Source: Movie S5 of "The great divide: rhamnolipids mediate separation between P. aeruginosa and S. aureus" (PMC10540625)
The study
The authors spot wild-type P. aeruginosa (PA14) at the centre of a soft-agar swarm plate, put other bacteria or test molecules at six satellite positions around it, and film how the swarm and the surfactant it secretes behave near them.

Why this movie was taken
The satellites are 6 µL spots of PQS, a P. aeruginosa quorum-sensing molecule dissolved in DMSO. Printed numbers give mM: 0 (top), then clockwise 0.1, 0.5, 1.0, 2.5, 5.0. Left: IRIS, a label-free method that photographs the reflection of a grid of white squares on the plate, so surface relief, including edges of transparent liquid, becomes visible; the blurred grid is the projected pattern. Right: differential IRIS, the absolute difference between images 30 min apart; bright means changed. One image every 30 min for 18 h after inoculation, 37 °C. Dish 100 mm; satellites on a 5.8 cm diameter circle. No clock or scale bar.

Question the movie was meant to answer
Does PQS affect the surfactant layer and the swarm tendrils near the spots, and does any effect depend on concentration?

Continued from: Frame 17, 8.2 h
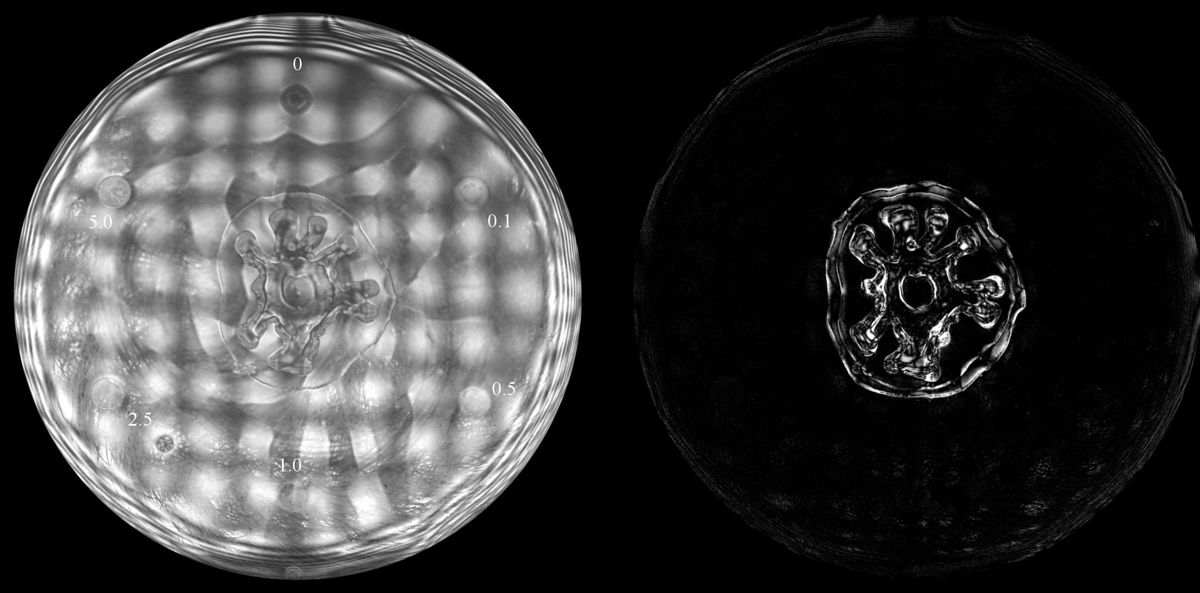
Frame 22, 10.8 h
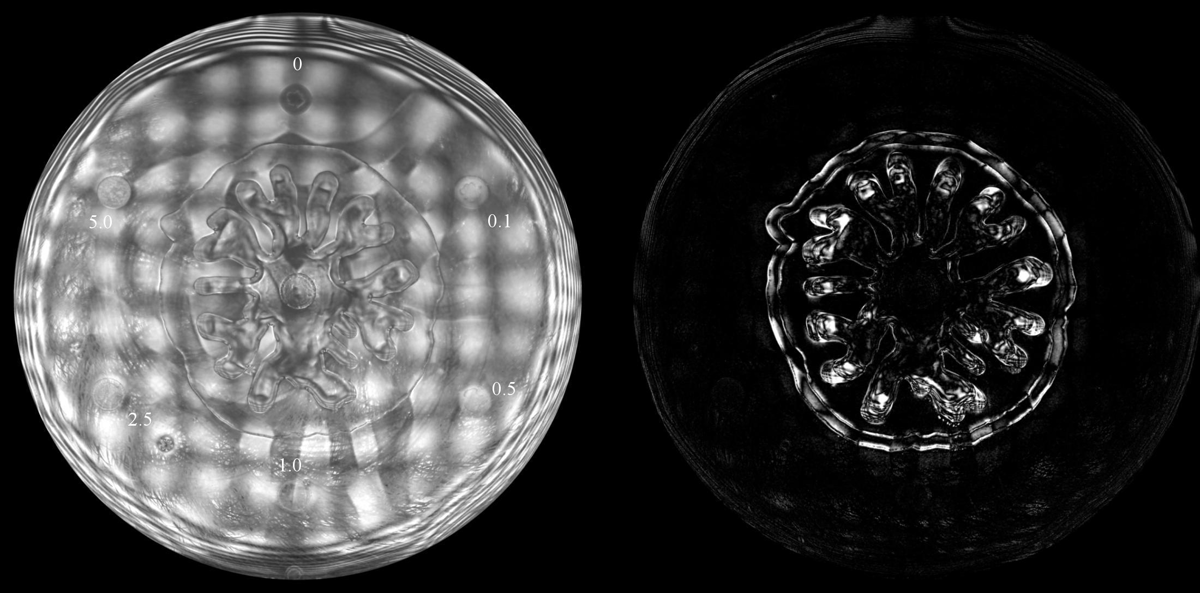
The PA14 swarm now expands at a steady pace, its surfactant film and cell-rich tendrils advancing together. The film edge grows from roughly 13 to 20 mm in radius, about 1.4 mm per half-hour, and most tips keep a few millimetres behind it. This coupling fits continued rhamnolipid and HAA supply with cells filling the wetted zone, and in other PA14 swarms tips and film likewise advanced in lockstep (PMC10327653), though the imaging cannot identify the molecules.

Broad tips split, notably toward 0.1 and 5.0 mM, while new fingers fill gaps toward 0.5 mM and between 2.5 and 5.0 mM. Neighbouring arms stay separate. The centre and necks become quiet while the tips keep changing, so active reshaping is concentrated at the outer ends; probably cells and fluid accumulate there.

Correction: the film's bump toward 5.0 mM has travelled and grown with the front, so a fixed patch of uneven wetting explains it poorly; a persistent disturbance of the edge is likelier. PQS attraction is not established. The film is nearest the solvent control, about 4 mm from it, and no tendril has met a spot.

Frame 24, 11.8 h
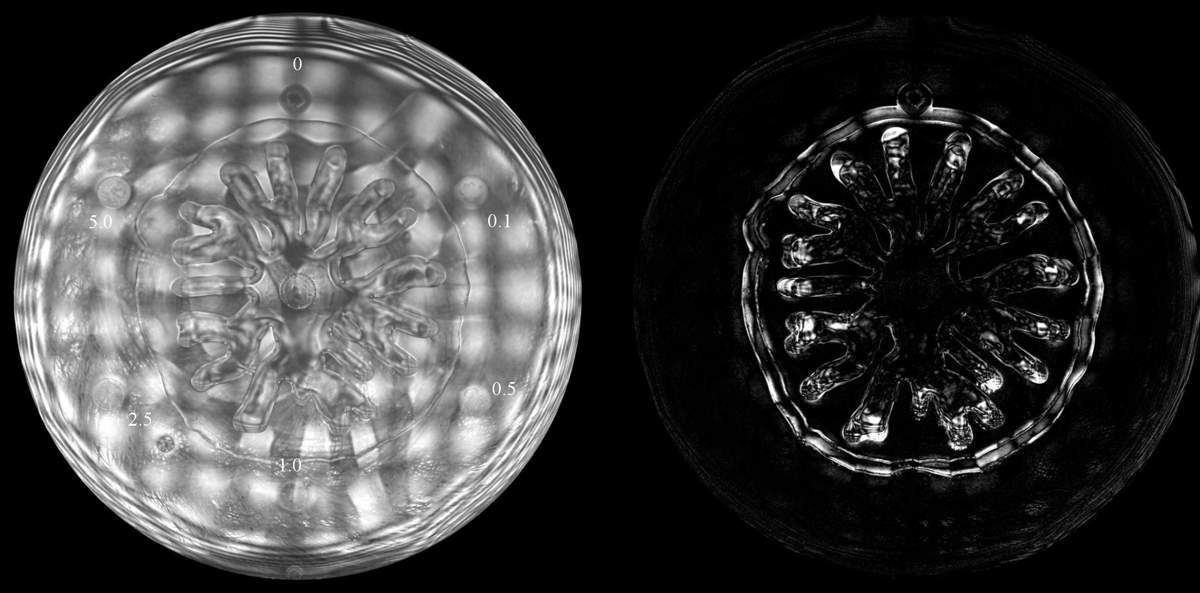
The PA14 swarm keeps enlarging in its two layers, and its surfactant film is just meeting the first satellite, the solvent control. The film edge gains 3.5 to 4 mm in the hour, slightly faster than before, and most tendrils lengthen by a similar amount, so the lead of a few millimetres persists. Continued rhamnolipid and HAA output probably keeps wetting new agar ahead of the cells.

The 0 mM footprint now shows in the differential view as the front touches its inner edge. Since this spot contains no PQS, the change is probably film wetting or bending the surface left by the drop.

The arms mostly straighten and extend without merging; a few tips broaden or fork, including those on the 1.0 mM side.

Correction: the bump toward 5.0 mM did not keep growing. The neighbouring film caught up, leaving only a small notch, which fits a passing edge disturbance and further weakens PQS attraction. The film is still short of the PQS spots.

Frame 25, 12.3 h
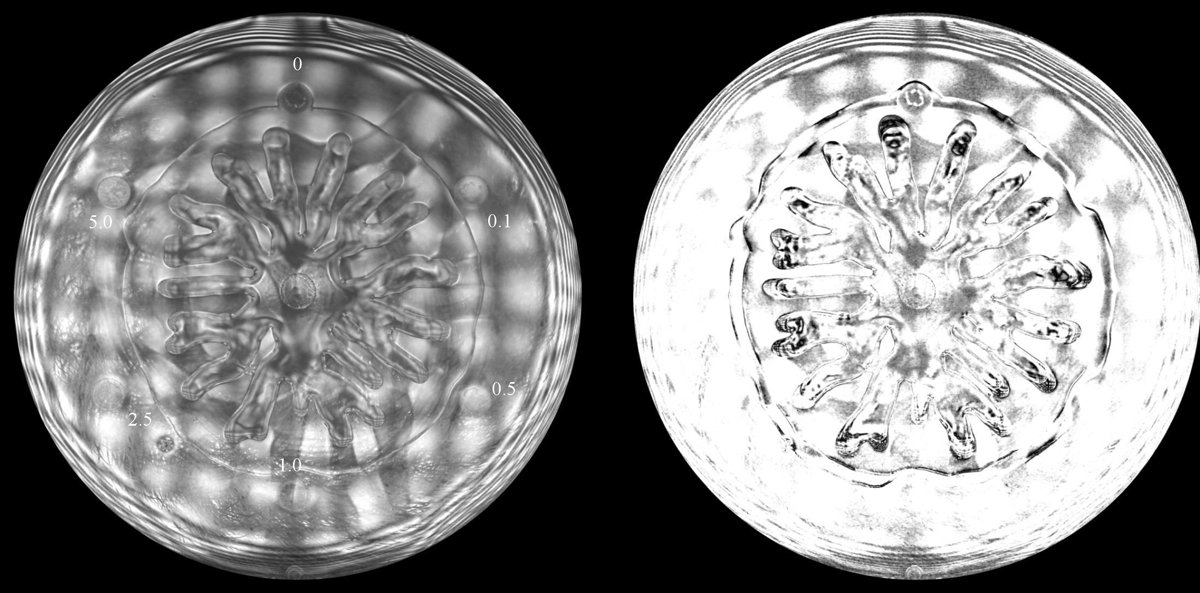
The surfactant film now behaves differently at the solvent control than in front of some PQS spots, the first hint that PQS resists its spread. On most free stretches the edge gains about 2 mm, much as before. At 0 mM it sweeps around the footprint and bulges some 3 mm ahead of its flanks, so the drop's residue seems easy to wet and DMSO alone is no barrier. Facing 1.0 and 2.5 mM, the paired differential outlines, which look half an hour ahead, nearly merge while those beside them stay apart. The film there is slowing just short of the spots, starting shallow dents. The edge also looks angular toward 0.1 mM, so dose dependence is unresolved.

The cells have not reached the spots, so a local physical effect is likely: hydrophobic PQS may alter surface tension or wettability. Uneven gel remains possible. Tendrils extend about 2 mm and fork without turning away. The plate-wide differential brightening reflects a much brighter following exposure, not wetting.

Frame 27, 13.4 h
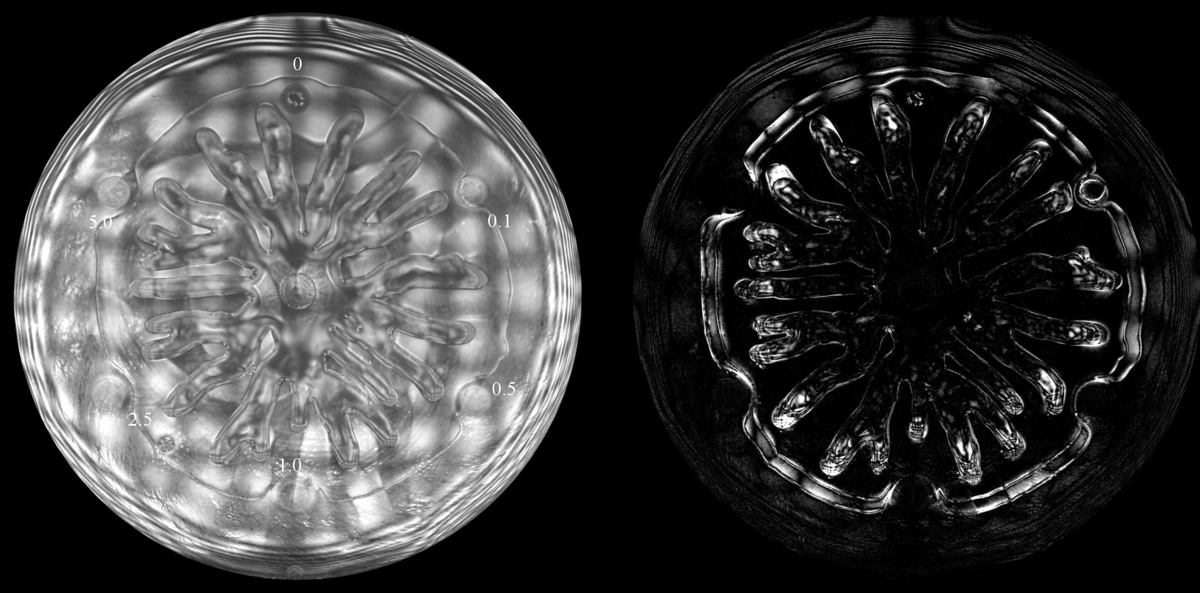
PQS now clearly holds back the surfactant film locally. On free stretches the film advances about 4 mm in this hour, much as before, and it passes completely over the solvent control. Facing 0.5, 1.0, 2.5 and 5.0 mM, it stalls at or just short of the spots while both flanks move on, turning shallow dents into deep bays. At 0.1 mM the front is only notched, and the differential ring outlining the footprint suggests that the film is now entering or wrapping around it. That supports a dose threshold between 0.1 and 0.5 mM; above it, the bays do not grade neatly with dose. The repeated match to PQS spots makes uneven gel an unlikely explanation.

The cells remain behind the film, so the block is probably physical: hydrophobic PQS may reduce wettability or cancel the surface-tension gradient that pulls the film forward.

Tendrils lengthen and fork as before. The one heading toward 5.0 mM is nearing the stalled film edge without turning, so repulsion of the cells themselves, reported in other studies, is not yet shown here.

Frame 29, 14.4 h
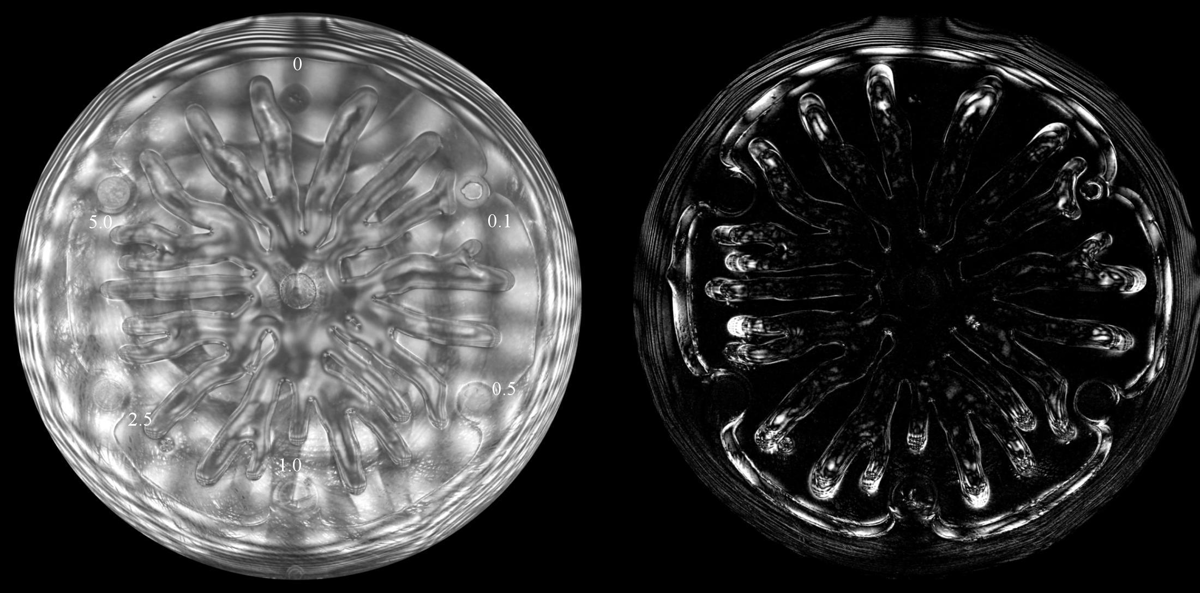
PQS spots now appear to affect the tendrils as well as the film. The arm heading for 5.0 mM turns, its tip swinging round the side of the spot facing the solvent control. The arm facing 0.1 mM also splits and bends, but only about half a millimetre from the spot. The arms near 0.5 and 2.5 mM pass alongside. Cells may be sensing PQS, but they may simply be steered by the deformed film, which still lies ahead of them. At the solvent control, the nearer arm was aimed at one margin; it swings slightly outward yet runs close along the footprint, so bending alone is not unique to PQS and the control tests steering weakly.

The film keeps gaining about 4 mm on free stretches and nears the dish wall, deepening the bays at 0.5, 2.5 and 5.0 mM. At 1.0 mM the gap stays narrow and the footprint's interior begins to change, perhaps as fluid creeps in.

Correction: 0.1 mM also delays the film, so the effect does not vanish below the threshold I placed above it, but it is weaker. The film has wrapped that footprint and entered its margin, leaving a ragged, apparently dry patch inside and a narrow cleft behind.

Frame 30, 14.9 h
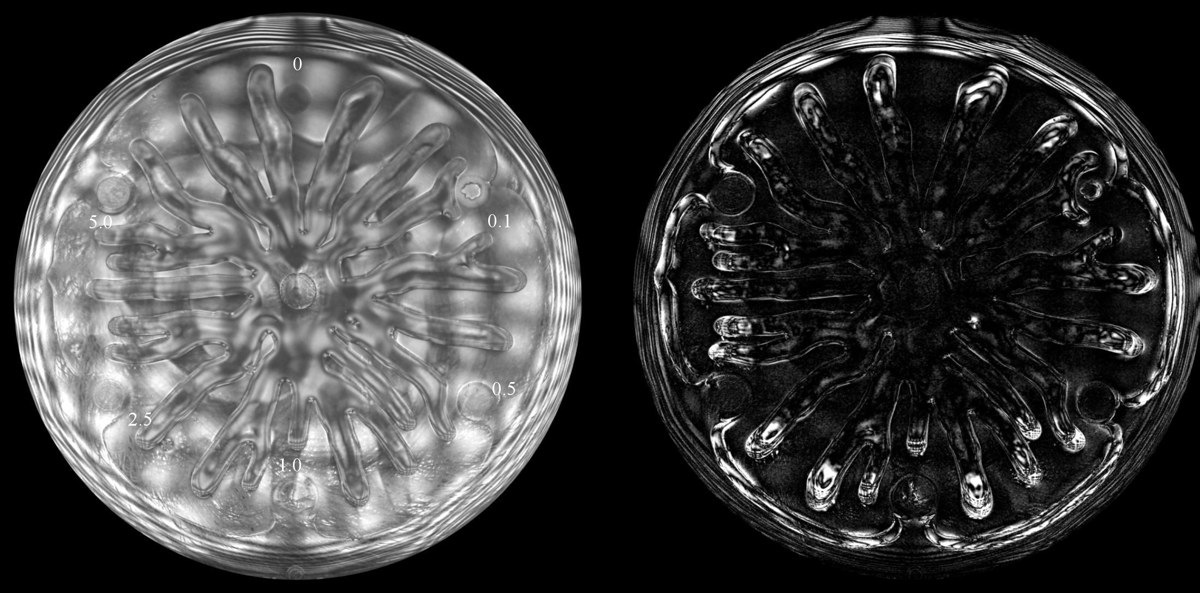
PQS spots continue to shape both layers, and their influence on the cells may now follow dose, though each dose is judged from one nearby arm. The split arm at 0.1 mM keeps growing almost against the footprint, its branches passing either side. At the solvent control, too, an arm's flank runs within about half a millimetre of the spot without covering it. At 0.5 mM the nearest arm keeps about 2 mm away, and the arm deflected at 5.0 mM passes with a gap of 2 to 3 mm. The short arm aimed at 1.0 mM gains well under a millimetre and is slowing about 4 mm short, while its neighbours gain nearly 2 mm. A diffusing PQS halo could do this through sensing or altered wetting. That short arm, however, was already slower than its neighbours at 12.3 h, when much farther from the spot, so they may be taking its cells and fluid.

The film still gains about 2 mm where it has room before the dish wall. Behind 0.1 mM its flanks have now come together at the footprint's outer edge, whereas the higher-dose bays stay open and pinned, so the hydrophobic barrier probably lasts longer at higher dose.

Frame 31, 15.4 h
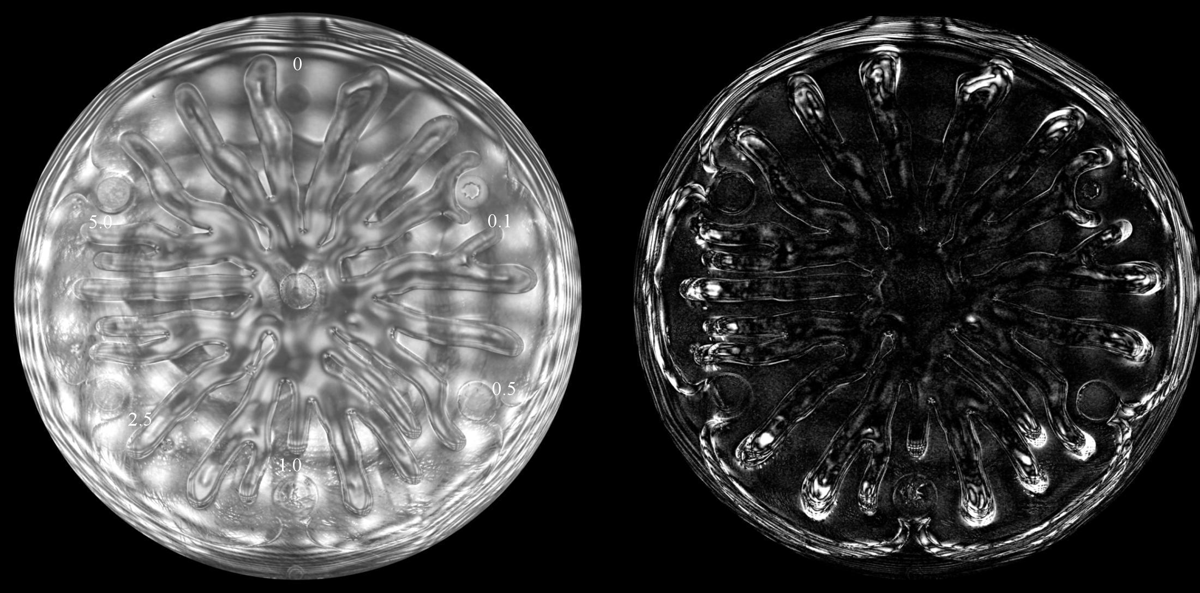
The surfactant film is now closing in behind some PQS spots, and it has already rejoined beyond the weakest. Behind 0.1 mM only a shallow cusp near the wall remains, with a shrinking patch inside the footprint. The flanks behind 0.5 mM are curling toward each other, and the neck behind 1.0 mM has narrowed to under 4 mm; behind 2.5 and 5.0 mM the bays are still open. The film therefore probably goes around the PQS residue by sideways spreading, with rhamnolipid-laden fluid still pushing outward, and closes sooner where less PQS opposes it. Elsewhere the approaching dish wall limits its advance, so slowing there says nothing about surfactant output.

Most tendrils still gain 1.5-2 mm, and their tips change far more than their bases. The short arm aimed at 1.0 mM creeps only about half a millimetre, still between 3 and 4 mm from the spot. The arm diverted at 5.0 mM continues past on the control side. At 0.1 mM the split arm now presses against the footprint's edge and its branches begin to curl around it, while an arm bending alongside 0.5 mM keeps about 1.5 mm away. Closer approach at the lowest dose supports, but with single arms does not prove, a dose effect on the cells.

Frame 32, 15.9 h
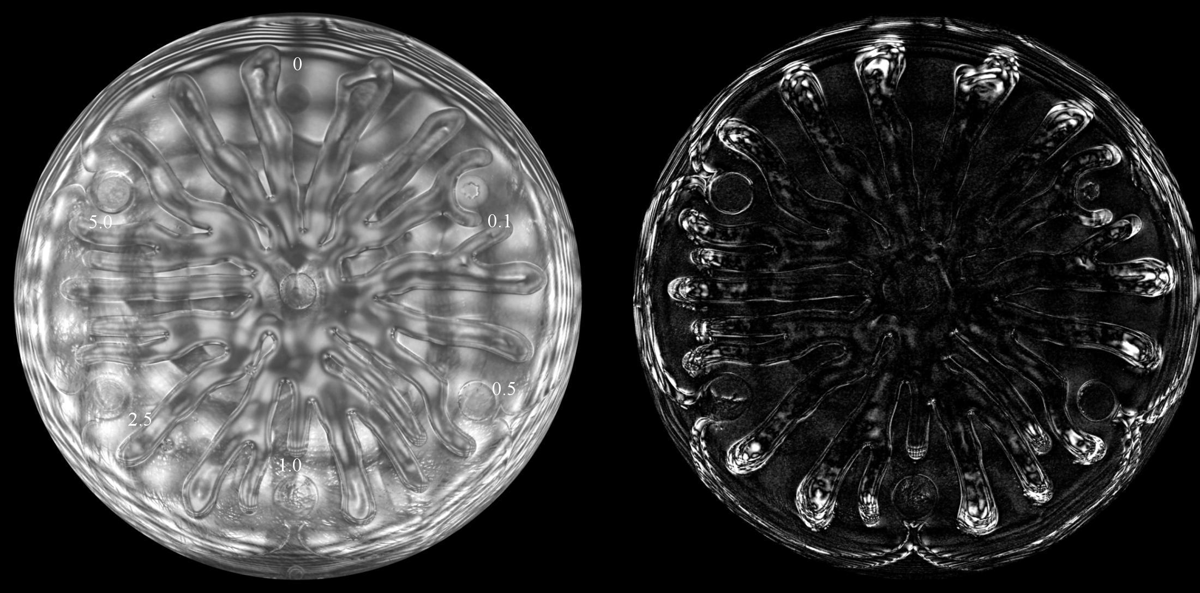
The surfactant film is closing around the outer sides of the PQS spots one after another, enclosing their residue without visibly sweeping over it. It had already passed 0.1 mM; now its flanks meet just beyond 0.5 mM. Behind 1.0 mM the gap shrinks to a seam less than 2 mm wide, which the forward-looking differential view shows ending in a cusp. Behind 5.0 mM the flanks are still about 3 mm apart but converging at the footprint's outer edge, and the bay at 2.5 mM is wider still. Closure from the sides fits rhamnolipid-laden fluid still spreading wherever PQS does not locally oppose wetting, and the order so far suggests that the barrier lasts longer at higher dose.

The cells show that the spots steer tendrils without simply driving them away. On the 2.5 mM side of the 5.0 mM spot, an arm advances about 2 mm while its tip starts to hook toward the outer side of that spot, keeping about 2 mm clear; the arm on the control side also curves outward past it. They may follow the film's wetted path, though PQS sensing remains possible. Branches curling beside 0.1 mM lengthen more slowly, and the short arm facing 1.0 mM barely creeps.

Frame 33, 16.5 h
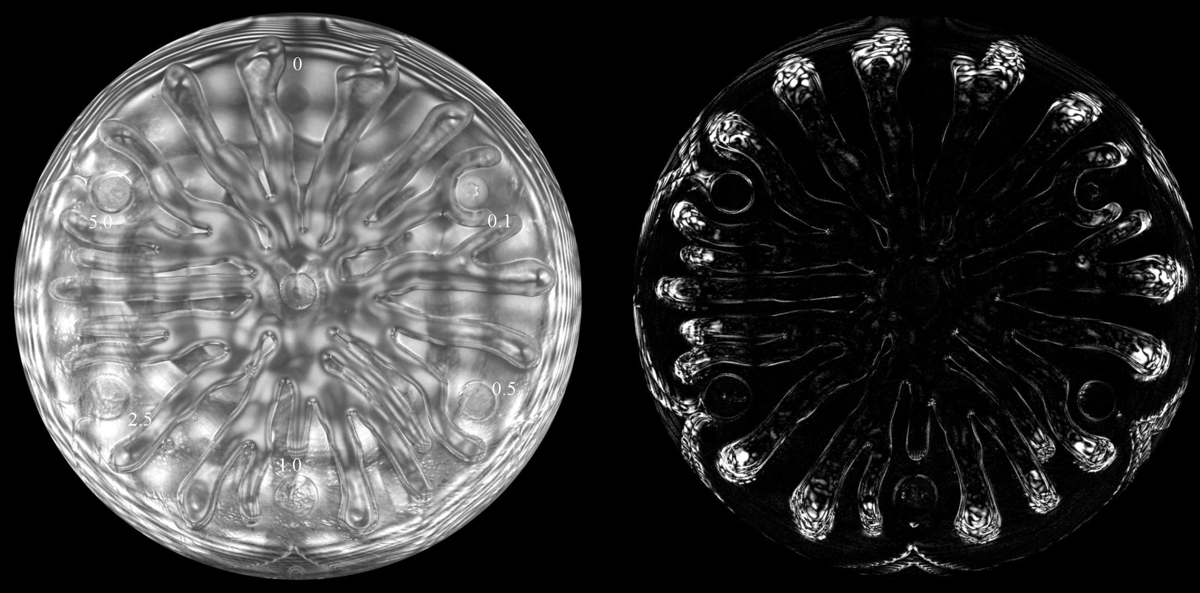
The surfactant film has now rejoined beyond the middle-dose PQS spots as well as the lowest, so PQS has blocked it locally rather than stopped its spread. Behind 1.0 mM, the seam retracts from the footprint, leaving a shallow cusp near the dish wall and a small crescent just outside the spot. At 0.5 mM, the cleft also detaches, leaving only a remnant nearer the wall. Once the flanks touch, surface tension probably zips the edge outward. Behind 5.0 mM the flanks nearly touch at the spot, while at 2.5 mM a gap is still open. At 0.1 mM, the patch inside the footprint shrinks, perhaps as fluid creeps in, which fits a weaker barrier. Along most of the wall, no moving film edge remains, probably because it has run out of plate.

Most tendrils still gain 1.3-2 mm, but the arm facing 1.0 mM has almost stopped, roughly 3 mm short. The arm curving around 0.5 mM lengthens past it without its flank closing the 1.5 mm gap. As film now surrounds these spots, a moving film edge alone cannot hold the cells back; residual PQS may be sensed, or the film beside the spots may stay altered, since tendrils in other work are deflected by molecules that change surfactant flow (PMC10327653). At 0.1 mM, by contrast, the branches hug the footprint.

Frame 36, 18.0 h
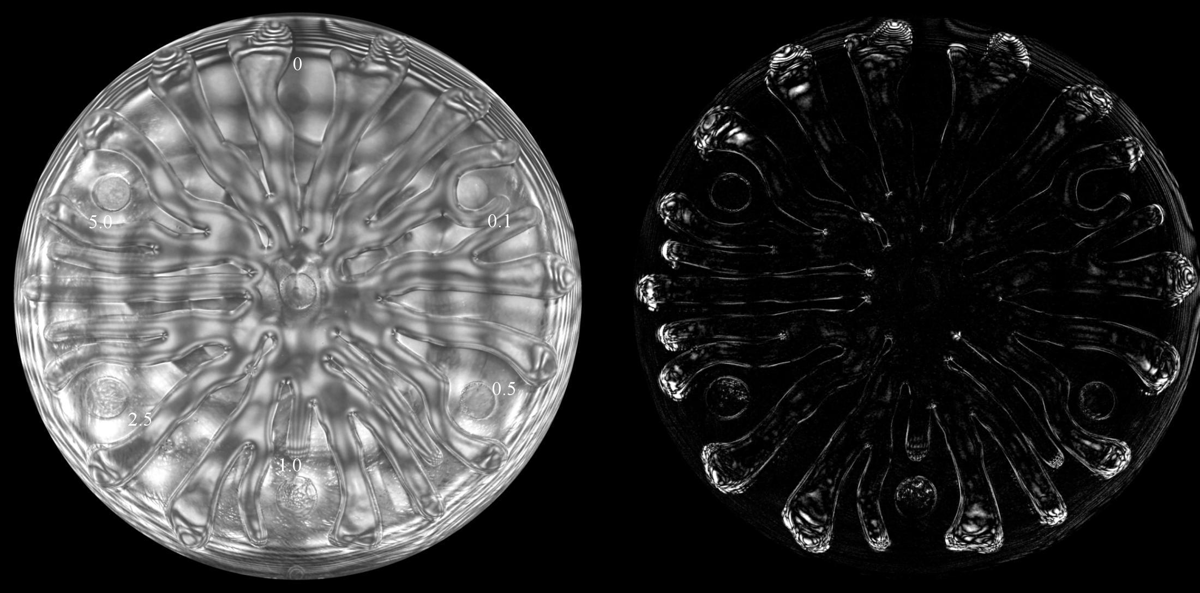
The PA14 swarm is running out of plate: its surfactant film finishes joining beyond the PQS spots, and the tendrils reach or near the dish margin. The last traces behind 0.5 and 1.0 mM vanish near the wall, the gap at 5.0 mM closes by 17.0 h, and 2.5 mM closes last, at about 17.0-17.5 h, so PQS delayed the film locally without lasting rupture. Tips slow near the wall, and many broaden, probably because cells and liquid still arrive where they can no longer advance.

The residue still resists fluid according to dose. At 0.1 mM the ragged patch inside the footprint is gone, as if fully wetted, while at 0.5 mM and above a distinct ring persists around the spot, up to about 0.7 mm outside its original margin at the three highest doses. Fine change inside the 0.5, 1.0 and 2.5 mM rings may be fluid slowly entering.

The cells still cross no spot, but their clearance differs. A forked arm wraps around 0.1 mM practically touching it, and an arm runs within about half a millimetre of the solvent control. The nearest arms keep about 1.5 mm from 0.5 mM and 2 to 3 mm from 1.0, 2.5 and 5.0 mM. This fits exclusion that rises and then levels off with dose, through sensing or altered wetting, although each value rests on one or two arms and the one facing 1.0 mM was also crowded.

